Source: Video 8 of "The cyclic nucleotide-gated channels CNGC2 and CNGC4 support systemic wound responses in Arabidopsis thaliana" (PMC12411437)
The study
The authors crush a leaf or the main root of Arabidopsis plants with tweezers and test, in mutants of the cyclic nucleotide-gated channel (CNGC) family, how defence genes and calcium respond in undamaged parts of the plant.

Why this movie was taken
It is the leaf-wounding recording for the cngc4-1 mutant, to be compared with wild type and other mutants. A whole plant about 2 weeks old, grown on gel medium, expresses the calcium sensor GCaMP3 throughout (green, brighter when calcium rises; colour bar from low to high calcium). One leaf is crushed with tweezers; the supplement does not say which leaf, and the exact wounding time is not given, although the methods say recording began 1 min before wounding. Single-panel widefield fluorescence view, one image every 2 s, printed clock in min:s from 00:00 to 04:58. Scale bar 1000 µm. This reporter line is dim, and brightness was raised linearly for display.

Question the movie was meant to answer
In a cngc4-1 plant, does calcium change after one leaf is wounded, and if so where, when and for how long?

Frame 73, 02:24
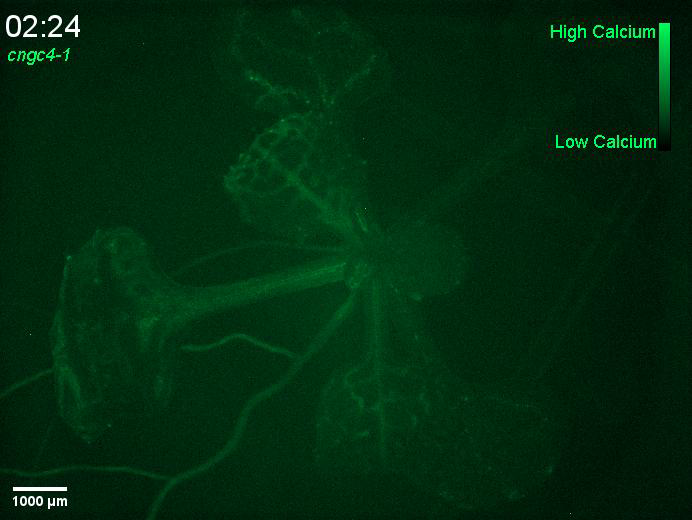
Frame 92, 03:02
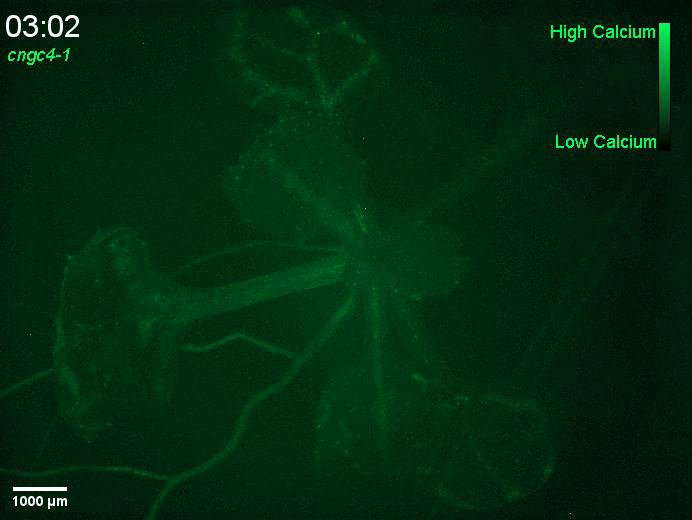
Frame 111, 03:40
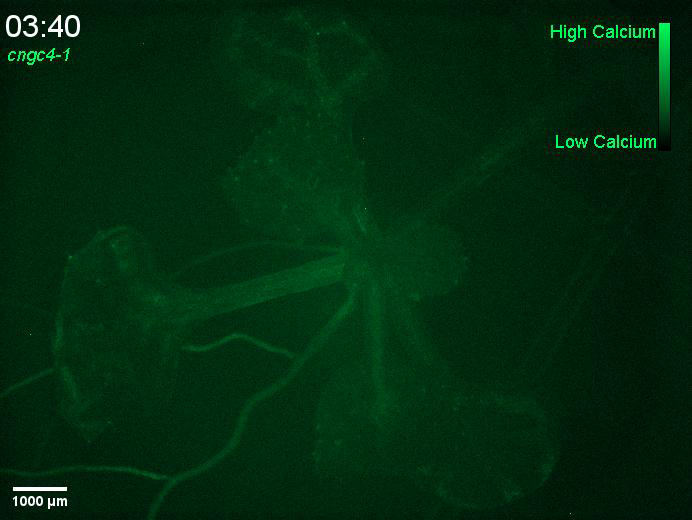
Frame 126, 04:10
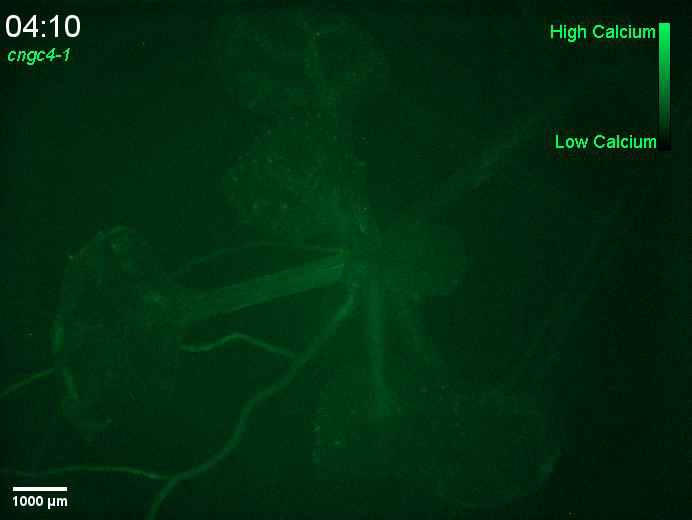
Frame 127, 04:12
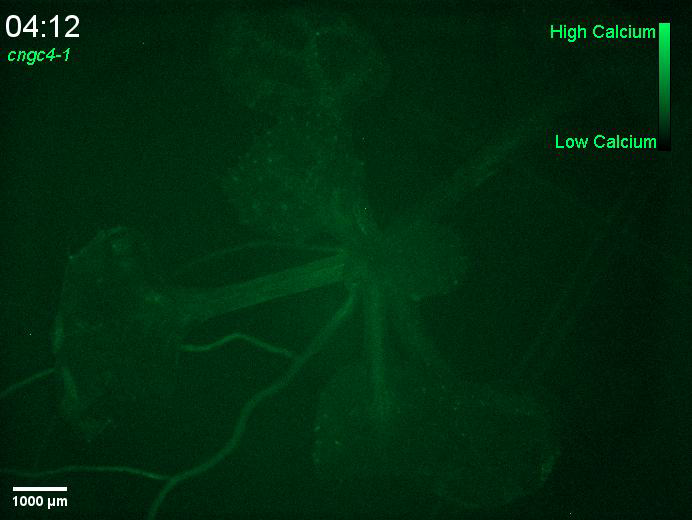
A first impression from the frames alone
One lateral root brightens late and alone while its parent root stays flat. Seen: this lateral gains GCaMP3 signal from about 02:20-02:40, is brightest next to the main root at about 03:28-03:40, then fades by 04:58. The adjoining main root keeps its signal, and my notes record about 70% gain in total signal, so sharper focus alone is unlikely. Known: wound calcium signals are usually described as travelling through the vasculature, which here should cross the main root first. Inference: fluid from the crushed blade may spread along the gel to this root, or a signal may pass deep in the main root unseen. A delayed touch response is less likely more than two minutes after handling. Leakage would mean that part of the apparently systemic root response in such assays travels outside the plant.

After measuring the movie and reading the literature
Side root near a crushed leaf brightens late
After a leaf is crushed, one of three visible side roots slowly brightens while the main root it joins stays flat; similar isolated side-root signals occur in two of four sister movies, and what causes them is untested.

The cause of this signal cannot be settled here: there is no lift-only control, no barrier or dye test, and no pre-wound baseline for this root. What can be settled is that the signal is real.

When the leaf is crushed and pulled back, a lateral root hidden beneath it is uncovered. About a minute later part of it brightens. Over its proximal 1.7 mm the signal rises 70%, doubling near the junction, peaks at f105-112 (about 03:30-03:40), and mostly falls back. The same measure in 12 of 12 main-root segments gives at most 11%. Width stays constant while flux doubles and drift is tiny, so focus is not the reason. It is one of three laterals, and its own distal part dims.

The rise starts about 1.1 mm out and moves toward the parent root at about 15 um/s, ending at the junction. That speaks against a signal arriving through the main root.

Wound fluid over the gel is a fair idea, since external amino acids or extract trigger calcium waves. But the point of this lateral nearest the blade responds last, and the left lateral, closer still, does not respond. In its favour, the upper lateral's nearest segment rises slightly, x1.16.

Among four other leaf-wound movies, two show clear isolated lateral rises. In cngc19-1 one lateral of three flares about fourfold within 6-16 s; its tip lies beside the crushed blade, so contact and fluid both fit. In cngc20 all three laterals rise: one flashes as a leaf edge moves, about 6 mm from the wound, and two rise slowly, 3-4.6 mm away, too far for diffusion. There the main root has one bright patch (x1.28) near a junction, so 'flat' is not absolute. Wild type (root moved) and cngc2-1 (gradual rise near the frame edge) are ambiguous. In all, 5 of 13 laterals in 3 of 5 movies are clear.

I favour disturbance during leaf handling, at about even odds: leaf and tool passed over this root at f31-33. Against it, the delay is long, and one slow cngc20 lateral was not visibly handled. Spontaneous or local activity remains open.

The paper plots only the main root, says the wave does not enter the root system, and its Figure 3 montage stops before this peak. Figure 5 was read by caption only. The nearest known work shows slow local calcium signals in laterals that are themselves wounded. I score this as a modest new case of a known kind.

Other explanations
Wound fluid over the gel, about 18%. For: start point about 33 px (0.6 mm) from the blade; external amino acids or crude plant extract trigger calcium waves on cotyledons (PMC9586480); the upper lateral's segment nearest the blade rises slightly (x1.16 at f107, above the main-root range); in Video 3 the responding lateral's tip lies beside the crushed blade (its middle is about 1.5 mm away) and its distal part rises 2-3 frames before its base, which fits fluid or contact alike. Against: in this lateral the nearest point (24 px from the blade) rises last and weaker than the part 60 px away; the left lateral, 10 px from the blade, does not rise; two slow Video 5 laterals are about 3-4.6 mm from the wound (blade/petiole points picked by eye), too far for diffusion in a minute.
Spontaneous activity, or response to newly uncovered excitation light, about 22%. For: the never-covered Video 5 lateral rises slowly and patchily. Against light: that lateral was always lit. Only 60 s of pre-wound record exists.
Systemic signal passing deep in the main root, about 8%. Against: front moves toward the junction; main root flat.
Focus, drift or display, about 2%: a check argues against.

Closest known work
Nearest: PMC13614382 (opened, passages). Same: GCaMP3 calcium rise in Arabidopsis lateral roots that stays local and spreads slowly (half-distance 91-193 um, 2.6 um/s, decay 182-391 s). Differs: there the lateral itself is wounded; here a leaf is crushed and the front is about 15 um/s. 
PMC9586480 (opened, passages): external amino acids or extract trigger calcium waves on cotyledons; not roots beside a crushed leaf. 
PMC9923213 (opened, passages): elicitor dispersal within wounded plants. 
PMC7570281 (abstract only): mechanical stimulation raises calcium in roots. 
PMC12411437 (source, opened). 
Left as new: isolated lateral rises during leaf-wound recordings. I found none reported in the searches made.

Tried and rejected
Focus (width constant, flux doubles); drift; illumination (12 of 12 main-root segments flat); leakage ordered by distance (order fails in this lateral); entry from the main root (direction opposite). Failed tests: pre-wound baseline for this lateral (covered); Video 1 right lateral (trace lost after leaf movement). Literature on touch responses of mature laterals: abstracts only, no direct match. My first draft called Video 3's lateral 1.5 mm from the blade; that is its middle, its tip is beside the blade.

